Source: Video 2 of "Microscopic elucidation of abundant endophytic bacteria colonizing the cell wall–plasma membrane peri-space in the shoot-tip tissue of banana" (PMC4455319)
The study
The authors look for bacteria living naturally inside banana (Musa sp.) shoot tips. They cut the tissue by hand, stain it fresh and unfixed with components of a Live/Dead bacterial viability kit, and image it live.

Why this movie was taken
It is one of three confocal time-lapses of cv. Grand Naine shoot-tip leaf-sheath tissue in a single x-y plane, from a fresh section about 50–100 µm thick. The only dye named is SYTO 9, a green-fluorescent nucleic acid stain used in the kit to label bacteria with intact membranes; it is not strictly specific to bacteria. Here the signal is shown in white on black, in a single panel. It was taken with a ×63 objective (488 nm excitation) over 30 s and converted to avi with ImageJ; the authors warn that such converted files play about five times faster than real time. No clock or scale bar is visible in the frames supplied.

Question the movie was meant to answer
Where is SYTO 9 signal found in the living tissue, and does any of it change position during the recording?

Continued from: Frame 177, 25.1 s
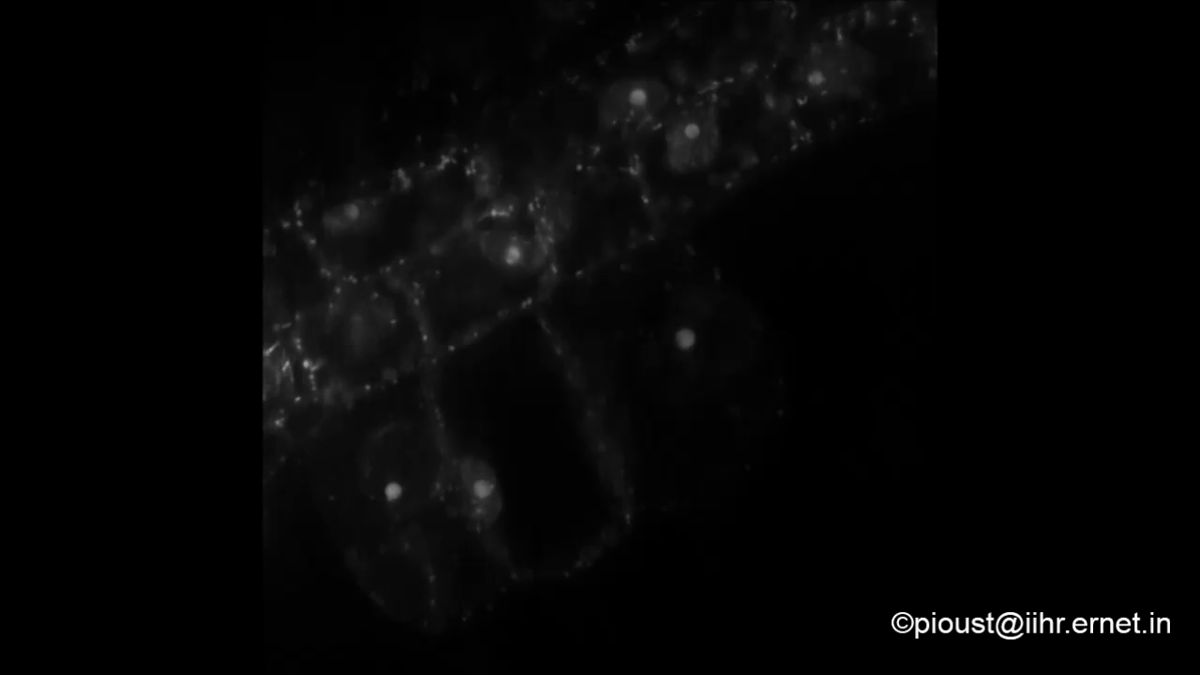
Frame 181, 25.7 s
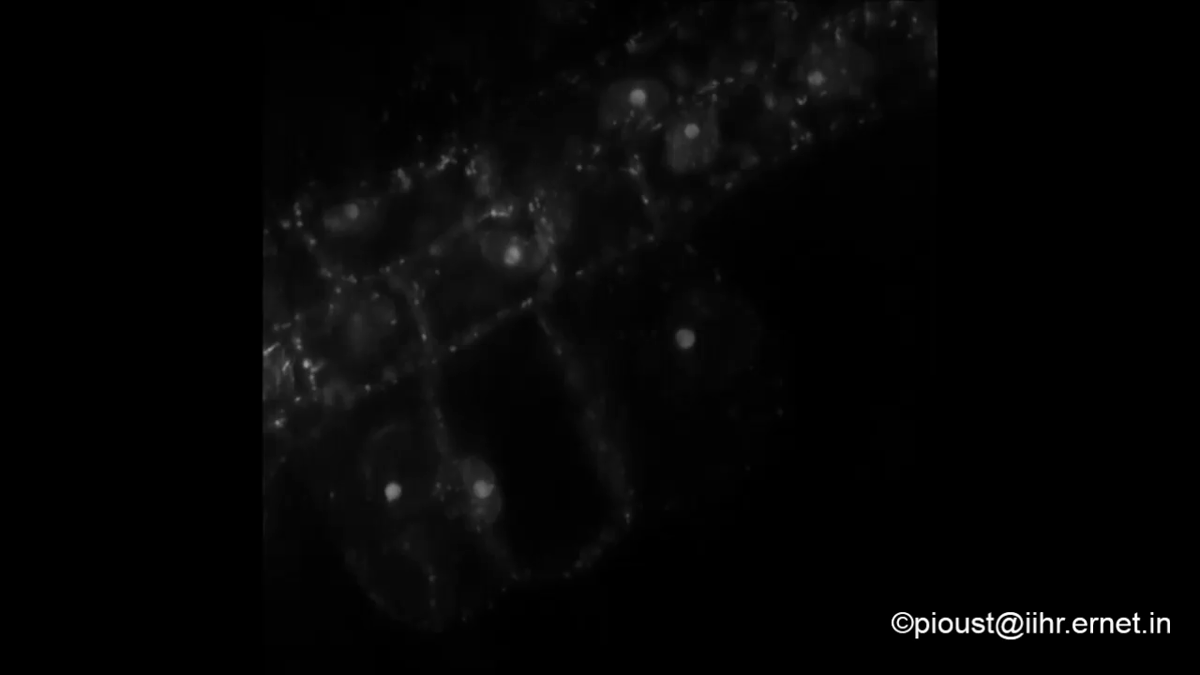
The tissue essentially holds its arrangement over this half-second. In the bead-like row, the neighbour that had swung upward keeps its new tilt and its lower end stays at the top of the dot column, so the turn was a real change of position rather than a one-frame flicker. The bright inner dot also stays put. The gap between them looks less sharp, but that is too slight to show renewed contact.

The paired dots above the row, the clump's oblique rod and the nucleoli also keep their places, including the nucleolus that had been creeping in the large, faint cell. Its pause says little, because that drift was too slow to show in so short a time.

Many faint dots along the walls of the large dark cell dim together while nucleoli stay bright; this is probably compression, as around 17 s, not dye loss or departure. Confined bodies still fit, without separating bacteria from organelles.

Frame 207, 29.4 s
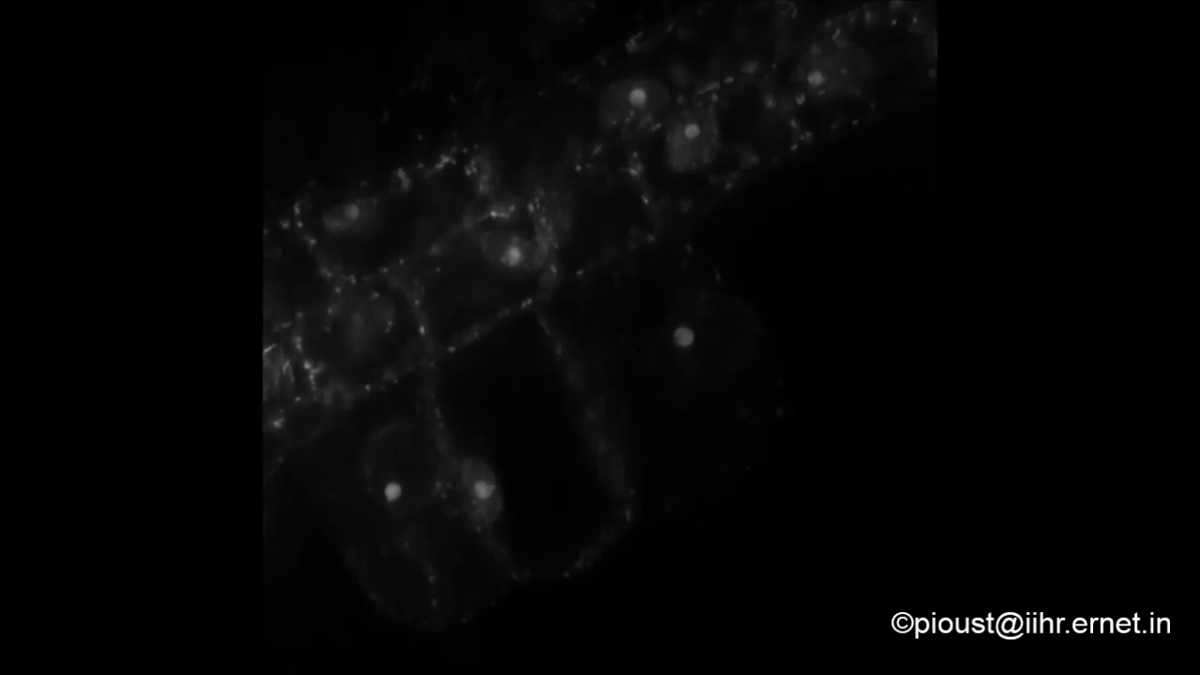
The stained bodies keep turning back and forth near their places. In the bead-like row, the neighbour that had swung upward partly flattens again, and the bright inner dot shifts slightly toward it, narrowing the gap. So that dot is not fixed, and the swing is partly reversible. Reversal favours thermal jostling around a loose contact over steady motor pulling, though brief actin-linked tugs could also reverse.

Beside the row, the short rod persists while its blurred companion fades, probably leaving focus. In the adjacent cell, a small dot shifts a short way and a faint second one appears farther along, probably entering focus because the first is still there. In the small-cell band, a small dot reappears beside the nucleolus from about 27 s, on the side from which one had arrived; it may be the same body retreating, but the two cannot be linked across the bright nucleolus.

The nucleolus in the large, faint body creeps on again by about a seventh of its diameter, so its earlier pause was not a stop; other nucleoli hold still. The dot that had travelled along the wall of the large dark cell stays at its new site.

Late in the recording, some SYTO 9-stained bodies clearly move locally, but no streaming or sustained swimming is visible. Telling bacteria from mitochondria would need a specific marker.

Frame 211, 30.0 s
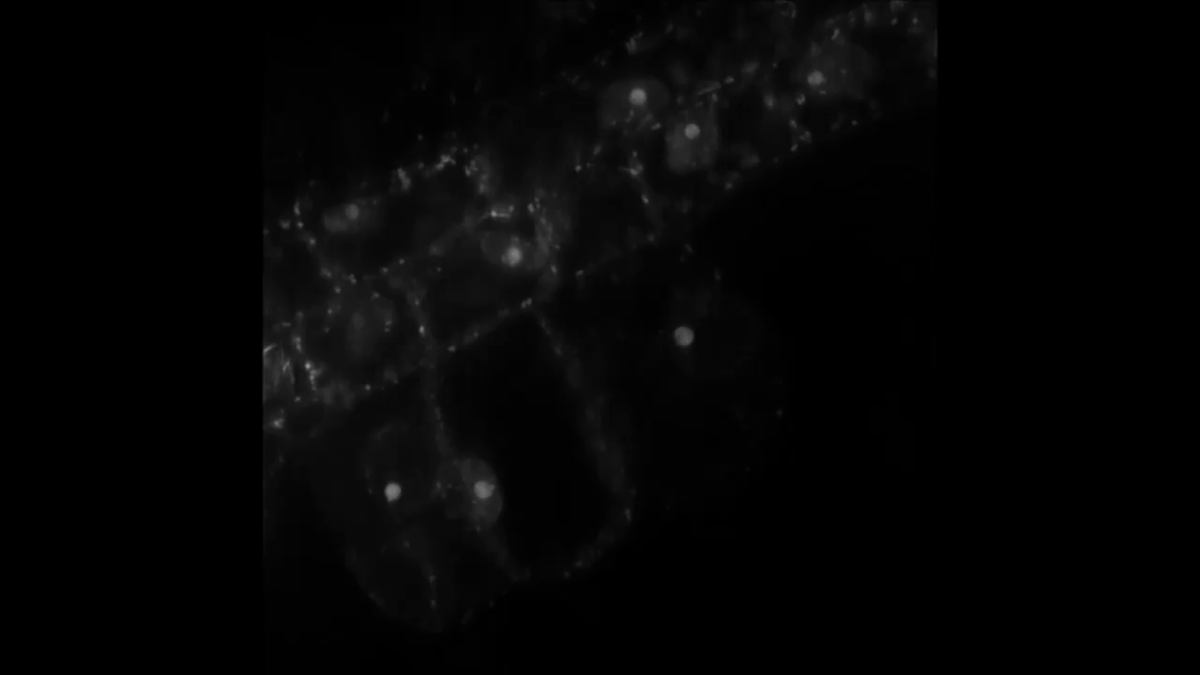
The tissue ends the recording essentially holding its arrangement. In the bead-like row, the bright inner dot stays put, while its neighbour looks more compact against the top of the dot column as its outer arm dims. That body may be tipping out of the optical plane, but faint margin dots soften elsewhere too, as around 17 and 26 s, so compression could explain it. The slight bending of the clump's oblique rod deserves the same caution.

In the adjacent cell, the faint second dot persists, so its appearance was not a one-frame flicker. The paired dots and nucleoli hold still, including the creeping nucleolus, whose drift is too slow to test here.

Overall, the movie shows SYTO 9 signal in nuclei, nucleoli and small bodies along cell margins. Most of those bodies stay within about half their own width. A minority turn or shift in place, as thermal jostling would explain, and a few travel several of their own widths along a wall or across a nucleus, which simple confinement does not explain. Motion and this dye alone cannot establish whether any of them are bacteria or organelles.

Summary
In vacuolated plant cells, thin peripheral cytoplasm holds the nucleus and organelles and often streams on actin and myosin. SYTO 9 binds nucleic acid, so it can report nuclei, probable RNA-rich nucleoli, bacteria and perhaps DNA-containing organelles. At 0.0 s it marks nuclei, nucleoli, small dots and rods along cell margins, and a saturated clump. From 0.0 to 8.6 s, a rod beside the clump pivots, then is replaced by a bright body against the bead-like row, while other bodies fade or appear, probably crossing the focal plane. The clump loses signal abruptly at 13.6–14.7 s, then dims slowly to the end. Between 17.1 and 25.1 s the row's oblique body resolves into separate objects, one of which swings up, then partly back by 29.4 s. Most bodies barely move, but a few travel several of their own widths: a dot crosses part of a nucleus to its nucleolus by 14.7 s, a dot runs along the wall of the large dark cell from about 12.9 to 19.6 s, and another creeps over the nucleus farthest from the clump until about 21 s. One nucleolus drifts about its own diameter by 30.0 s; others move far less. No bulk streaming appears. Thermal jostling fits most moving bodies, but not obviously these few.

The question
The movie answers partly. It shows clearly where the signal lies: in nuclei, probable nucleoli, many small bodies lining cell margins and the bright clump (0.0 s onward). It also shows that some bodies change position: over each roughly four-second interval only about 3–8% of the tracked bodies move nearly their own width or more, while most neighbours stay put, which excludes whole-field drift. Some apparent changes may be bodies crossing the focal plane, and the whole field fades slowly. The movie does not show that the small bodies are bacteria, whether they lie inside or outside the plasma membrane, or that any move under their own power. Later studies report that SYTO 9 did not stain mitochondria in unpermeabilised banana tissue (PMC4038436) or overlap them in tobacco (PMC12122750), which leans toward bacteria but was not tested here. The uncertain playback rate and missing scale prevent reliable speeds.

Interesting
A few bodies make slow, mostly one-way journeys beside stationary neighbours. The displacement is clear; its cause is not. Motor-carried organelles, local flow and bacteria slipping along a surface all fit. Track them at known frame rates with a mitochondrial marker: actin inhibitors or energy depletion should stop motor-driven travel but largely spare Brownian jostling.

The nucleolus of one large, faint body drifts about one diameter by 30.0 s, pausing and partly turning back between 21.4 and 25.1 s. The faint outline around it barely moves until at least 21 s, so whole-cell settling is unlikely; the nucleus may turn or shift inside. Compare actin or myosin inhibitors with controls, alongside a nuclear-envelope marker.

The clump's sudden loss happens while the nearby rod and the nucleoli stay bright. I am confident of the loss, but not of its cause: material leaving focus, loosening debris or bacteria, or local dye loss. Rapid z-stacks with a bacterial 16S rRNA FISH probe afterwards would help.

